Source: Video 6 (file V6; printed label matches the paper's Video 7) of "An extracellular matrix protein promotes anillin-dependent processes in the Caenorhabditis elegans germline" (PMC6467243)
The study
The authors deplete HIM-4 in C. elegans by feeding RNAi or use a mutant, and examine germ cells and contractile ring proteins in the gonad of live, anaesthetised young adult hermaphrodites.

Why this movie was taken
It is one of a series of photobleaching (FRAP) tests of protein mobility at the rachis. GFP marks ANI-2, an anillin family protein; him-4 is knocked down. A laser bleaches a chosen region. Single-plane spinning disk confocal; the two panels appear to be the same view, greyscale (left) and inverted (right). The printed clock runs 0 to 306 s over 103 frames, about 3 s apart (methods say 20 s). The text says mitotic zone, a figure title says pachytene. No scale bar is visible.

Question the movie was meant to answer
How does GFP::ANI-2 fluorescence in the bleached region behave over time when HIM-4 is depleted?

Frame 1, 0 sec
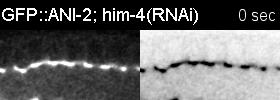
The syncytial germline is being filmed along its rachis, the shared cytoplasmic core of the gonad tube. Germ cells surround this core, and each stays open to it through a bridge rimmed by a stable actomyosin ring, so cytoplasm can pass between cells and core. ANI-2, a short anillin lacking the actin- and myosin-binding regions of canonical anillin, is known to line the rachis and keep these bridges stable and open. HIM-4, a secreted matrix protein, has been knocked down here. Bleaching will ask whether cortical ANI-2 exchanges: recovery requires unbleached molecules to arrive from the cytoplasm or from neighbouring cortex, while bound, immobile ANI-2 would leave a lasting gap.

At time zero ANI-2 is concentrated in a thin, gently bowed cortical line, far above the diffuse cytoplasmic signal, so the rachis lining still holds ANI-2 despite the knockdown. Dense segments alternate with weaker stretches, probably where the optical plane cuts bridge rims and the cortex between them. The side with slightly stronger haze may be the rachis core, since another ANI-2-rich patch beyond it could be the opposite wall. No clear bleached gap is visible, so this looks like the pre-bleach state; without a control, the patchiness cannot be attributed to HIM-4 loss.

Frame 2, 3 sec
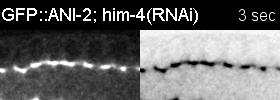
The rachis lining did not visibly change over these 3 seconds: each dense ANI-2 segment keeps its place, shape and spacing, including the kinked piece of cortex and the weaker links on either side of it. Small differences in the faint links are no larger than frame-to-frame noise. The patchiness is therefore a real, short-term stable arrangement of cortical ANI-2 rather than a momentary fluctuation, and the lining is not contracting or sliding noticeably at this timescale.

Constant brightness does not mean the molecules are fixed, because ANI-2 could be binding and leaving at equal rates; only bleaching can separate these. No segment has suddenly lost its signal, so the bleach has probably not happened yet, and this frame serves as a second baseline for judging any later loss and recovery.

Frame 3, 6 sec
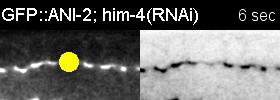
The laser has now destroyed the GFP on one short stretch of the rachis lining, leaving ANI-2 there dark but presumably still in place. The unobscured copy of the view shows the densest segment near the crest of the bow reduced to a faint thread with about a quarter of its earlier signal, and the segment beside it partly dimmed at the edge of the bleached zone, which the overlaid disc marks. The remaining thread could be incompletely bleached ANI-2 or a little that arrived within these 3 seconds; one frame cannot tell.

The flanking segments keep their position, so the cortex did not recoil as it probably would if a lining under tension had been cut. The cytoplasmic haze around the gap also dims, by roughly a fifth to a third close to the lining and less farther into the core, so the bleach reached a cytoplasmic pool as well, either in the plane or above and below it. The bleach therefore tests two populations at once. Refilling of the lining from its edges would suggest lateral movement along the cortex, and uniform refilling would suggest exchange with cytoplasm.

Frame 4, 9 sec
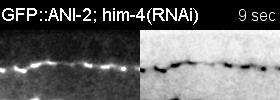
The bleached stretch of rachis lining has barely refilled in the first 3 seconds, so most of the ANI-2 there is not being replaced on this timescale. With the marker disc gone, both copies of the view show a faint thread with one slightly denser speck, essentially as dim as at 6 sec. The haze beside the gap is also still dim, so even the cytoplasmic pool has not yet mixed back, and this interval is too short to show by itself that the cortical ANI-2 is bound.

If unbleached ANI-2 were arriving quickly and steadily, the thread should have brightened. Its constancy makes incomplete bleaching the likelier source, although a small, fast-exchanging pool that had already refilled is still possible. The dense segments on either side keep sharp ends and do not spread into the gap, which gives no sign of rapid sliding along the cortex. Slower exchange, over tens of seconds or minutes, remains untested.

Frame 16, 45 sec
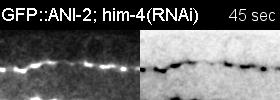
The ANI-2 in the rachis lining is still not being replaced: about 39 seconds after the bleach, the gap holds the same faint thread and small speck, with no gain. The cytoplasm behaves differently. The dimmed haze around the gap shrinks and regains some of its signal over these seconds, most clearly farther into the core, so part of the cytoplasmic pool probably mixes back in within tens of seconds. Supply near the lining is therefore being restored, yet the thread does not brighten evenly, and the dense segments beside it keep sharp ends rather than feeding ANI-2 inward. ANI-2 is probably held in a slowly turning-over cortical scaffold, but without a control this cannot be credited to HIM-4 loss.

The lining also keeps its shape, so cortical flow is not hiding recovery. The opposite ANI-2-rich patch reaches slightly further into view and gains a neighbouring segment, probably through a small tissue or focus shift. On the darker side, a faint partition and a GFP-poor round area, probably a nucleus, suggest germ cells, supporting the hazier side as the rachis core.

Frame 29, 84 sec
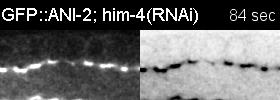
The bleached stretch of rachis lining still holds almost no new fluorescent ANI-2 about 78 seconds after the bleach. The same faint thread and speck persist, with only flicker-sized changes, so the bound ANI-2 exchanges little with either the cytoplasm or its neighbours over more than a minute. The dense segments flanking the gap remain in place and do not extend into it. The slight thinning of the link beside one flank could reflect imaging-induced bleaching or focus, so it is weak evidence for ANI-2 loss.

Meanwhile, the opposite ANI-2-rich wall edges toward the bleached wall and shows more of its length, while the bleached wall barely moves. A simple sideways drift would have carried both walls together, so the rachis may be narrowing slightly here, or the optical plane may be cutting it at a changing depth; one plane cannot decide. The pale, probably nuclear areas stay outside the core, in the germ cell layer.

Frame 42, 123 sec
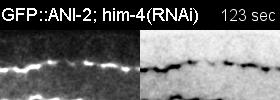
ANI-2 in the bleached stretch of rachis lining remains essentially unreplaced about two minutes after the bleach. The thread and its speck waver in shape between frames but the stretch as a whole gains no brightness, and the gap keeps its width. If bound ANI-2 exchanged with cytoplasm over tens of seconds, the stretch should have brightened visibly by now, so most of it is probably held in a scaffold that turns over in minutes or longer.

Away from the bleach, the links joining some unbleached segments become clearly stronger, including those on both sides of the kinked segment. Beyond the other flank, the long segment lengthens outward toward the rounded one. This probably reflects a small tilt or focus change bringing more lining into the plane, though local ANI-2 redistribution is possible. It also argues against cumulative imaging bleaching hiding a substantial recovery. The opposite wall has come a little closer again, so that the visible core is about 15 percent narrower at this place than before the bleach. That could be slight narrowing of the rachis or a different optical section through a curved tube; one plane cannot decide.

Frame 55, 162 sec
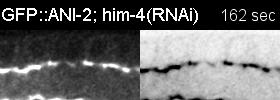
ANI-2 in the bleached stretch of rachis lining is still mostly not being replaced about 156 seconds after the bleach. The thread and speck flicker and flatten, and the interior of the gap as a whole is no brighter than just after the bleach. Only at one edge is there a change: the flank segment that the laser had partly dimmed regains signal, and its end reaches slightly further into the gap. This could be slow local supply of ANI-2 or more of that segment entering the plane. Most of the bleached ANI-2 is therefore either immobile or exchanging over many minutes; the nearly flat signal cannot yet separate these.

Elsewhere, unbleached links continue to fill in. The kinked segment now nearly joins its outer neighbour, and on the other side of the gap the long segment almost meets the rounded one, with a narrow weak spot between them. If this were general loading of ANI-2 from the cytoplasm, the interior of the bleached stretch should probably gain signal too, and so far it does not. A slight tilt or focus change exposing more lining remains likelier, although local rearrangement is possible. The opposite wall comes hardly any closer, giving little sign of continued rachis narrowing.

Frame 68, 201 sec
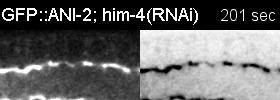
The bleached stretch of rachis lining now begins to regain a little ANI-2 signal, about 195 seconds after the bleach. The residual thread becomes more continuous, arching from one flank toward the speck, and from about 170 sec its brightness stays above the earlier level rather than merely flickering. The gain is small, about 6 percent of what the laser removed in the interior of the gap, so most of the scaffold has not turned over in more than three minutes. The partly bleached flank has recovered further at its inner end, and the gap is about a seventh narrower than just after the bleach. This suggests slow filling partly from the edge, although a small shift of the lining toward the gap contributes and a focus change could add to it.

Outside the gap, the kinked segment has now joined its outer neighbour into one unbroken stretch, and the long and rounded segments beyond the other flank form a smoother band. This lining seems to be coming gradually into the optical plane, although slow local rearrangement of ANI-2 cannot be excluded. The opposite wall stays about as far away, so the rachis shows no progressive narrowing.

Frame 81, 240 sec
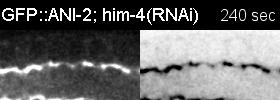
ANI-2 signal in the bleached stretch of rachis lining keeps rising slowly, reaching about 10 percent of the loss in the interior of the gap almost four minutes after the bleach. The arch between flank and speck wavers from frame to frame, but its average is brighter than at 201 sec and the speck is brighter too. The unbleached lining has brightened by only about a tenth since the start, while the residual thread has gained more than that proportionally, so general brightening is not the whole explanation. A small, slowly exchanging fraction of ANI-2 is the likelier reading, with most of the scaffold still unreplaced. The inner end of one flank has also reached further into the gap, which is now almost a fifth narrower, so supply along the cortex is possible.

Outside the gap, the link between the kinked segment and its outer neighbour becomes stronger still, while the kinked segment itself thins in its middle and a weak spot opens within the long segment. Such opposite local changes fit small shifts in the optical section or local rearrangement better than even loading from the cytoplasm. The opposite wall keeps its distance and the rachis shows no progressive narrowing. Without a control, the low ANI-2 exchange cannot be attributed to HIM-4 depletion.

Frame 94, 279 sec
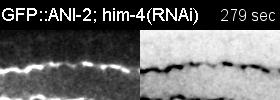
The slow return of ANI-2 signal continues: about 273 seconds after the bleach, the interior of the gap has regained roughly 16 percent of what the laser removed. The speck gains most, the arch beside it wavers around a slightly higher level, and the inner end of the partly bleached flank is again well filled. Most of the stretch is still dark, so the greater part of this ANI-2 is probably immobile, with a minor pool exchanging over minutes. In worms without the knockdown, another study found ANI-2 at the rachis mostly immobile, with about 29 percent mobile and a half-time near 129 seconds (PMC6224597), which is broadly similar.

Such retention is notable because ANI-2 lacks the actin- and myosin-binding regions of canonical anillin (PMC9669650). It is probably held through its C-terminal region, since in other anillins the C2, Rho-binding and PH domains together target the membrane (PMC6056237). A slowly exchanging lining would suit bridges that must stay open, though this movie does not test that role.

The unbleached lining stays bright, so general fading is not masking a large recovery. The opposite wall keeps its distance, giving no sign of further rachis narrowing.

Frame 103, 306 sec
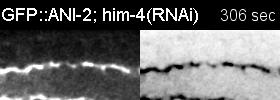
ANI-2 in the bleached stretch of rachis lining ends the movie mostly unreplaced, but not wholly so: 300 seconds after the bleach, about 18 percent of the lost signal has returned to the interior of the gap, nearly all of it after the first two and a half minutes. The speck is at its brightest since the bleach. The gap is about a fifth narrower, mainly because the inner end of one flank has filled in and both flanks have shifted slightly inward. Cortical ANI-2 here is therefore mostly retained for five minutes, with a small, slow resupply whose route, from cytoplasm or along the cortex, stays uncertain; a changing optical section may account for part of it. The link beyond the other flank also strengthens, probably with focus.

The lining remains continuous in outline without HIM-4, so retaining ANI-2 does not appear to need normal HIM-4 levels, provided the knockdown was effective. In the study's film without knockdown, bleached ANI-2 also returns only slightly, by about a tenth, but single films cannot exclude a modest effect. Laser damage that blocks local binding could also suppress recovery, although the intact cortical shape gives no sign of gross injury. If the methods' 20-second interval were correct instead of the printed clock, retention would be longer still.

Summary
In the C. elegans gonad, germ cells surround a shared cytoplasmic core, the rachis, and open into it through stable bridges. ANI-2, a short anillin, is known to line the rachis and help keep these bridges open. Here, with HIM-4 knocked down, ANI-2 still formed a dense cortical lining at 0 and 3 s. By 6 s the laser had bleached one short stretch to about a quarter of its signal and dimmed the haze around it. The haze partly refilled within tens of seconds, but the cortical thread did not brighten for about two and a half minutes. From about 170 s the thread and its speck rose slowly, regaining about 18 percent of the lost signal in the interior of the gap by 306 s. Over the same time the inner end of one flank filled in and the gap narrowed by about a fifth. Most cortical ANI-2 is therefore probably held in a slowly exchanging scaffold, with a minor mobile pool. Links between some unbleached segments strengthened, and the opposite wall came about 15 percent closer by 123 s and stayed there, probably through a changing optical section, though slight narrowing of the rachis is possible.

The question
With HIM-4 depleted, GFP::ANI-2 in the bleached stretch stayed flat until about 160 s and then recovered slightly, to roughly a fifth of the loss by 306 s on the printed clock. The frames at 0 and 3 s give the baseline, 6 and 9 s show the loss, 45 to 162 s the flat phase, and 201 to 306 s the slow rise. Unbleached lining brightened by only about a tenth, too little to explain the rise fully, but focus may contribute. In the study's film of GFP::ANI-2 without knockdown, recovery was similarly small, about a tenth. GFP::ANI-1 with him-4 knocked down recovered about nine tenths, so the depleted rachis can refill a bleached stretch. Elsewhere, ANI-2 without knockdown was about 29 percent mobile (PMC6224597). The movie answers the descriptive question, but one film per condition cannot show a modest effect of HIM-4, and the knockdown is not verified here. The 20 s interval in the methods would lengthen the retention time.

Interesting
1. The haze around the bleached stretch dims and partly refills within tens of seconds, while the lining does not. This suggests a mobile cytoplasmic pool next to a bound cortical one. I am fairly confident of the contrast, less of its source, since out-of-focus lining adds to the haze; bleach the core separately and image unlabelled worms.

2. Links outside the gap strengthen, most lastingly on both sides of the kinked segment, well before the bleached stretch gains anything. The change is clear, its cause uncertain: focus is likeliest, but ANI-2 could be redistributing locally. Z-stacks with a second membrane or cortical marker would distinguish these.

3. The late recovery is strongest at the inner end of one flank and at the speck, rather than even along the gap. Slow lateral supply, attachment at preferred sites and a small shift of the lining could each produce this. Confidence is moderate that the rise is real and low for the route. Photoconvert ANI-2 to follow bound molecules directly, repeat with anillin-homology or PH mutants, and film longer in z-stacks.

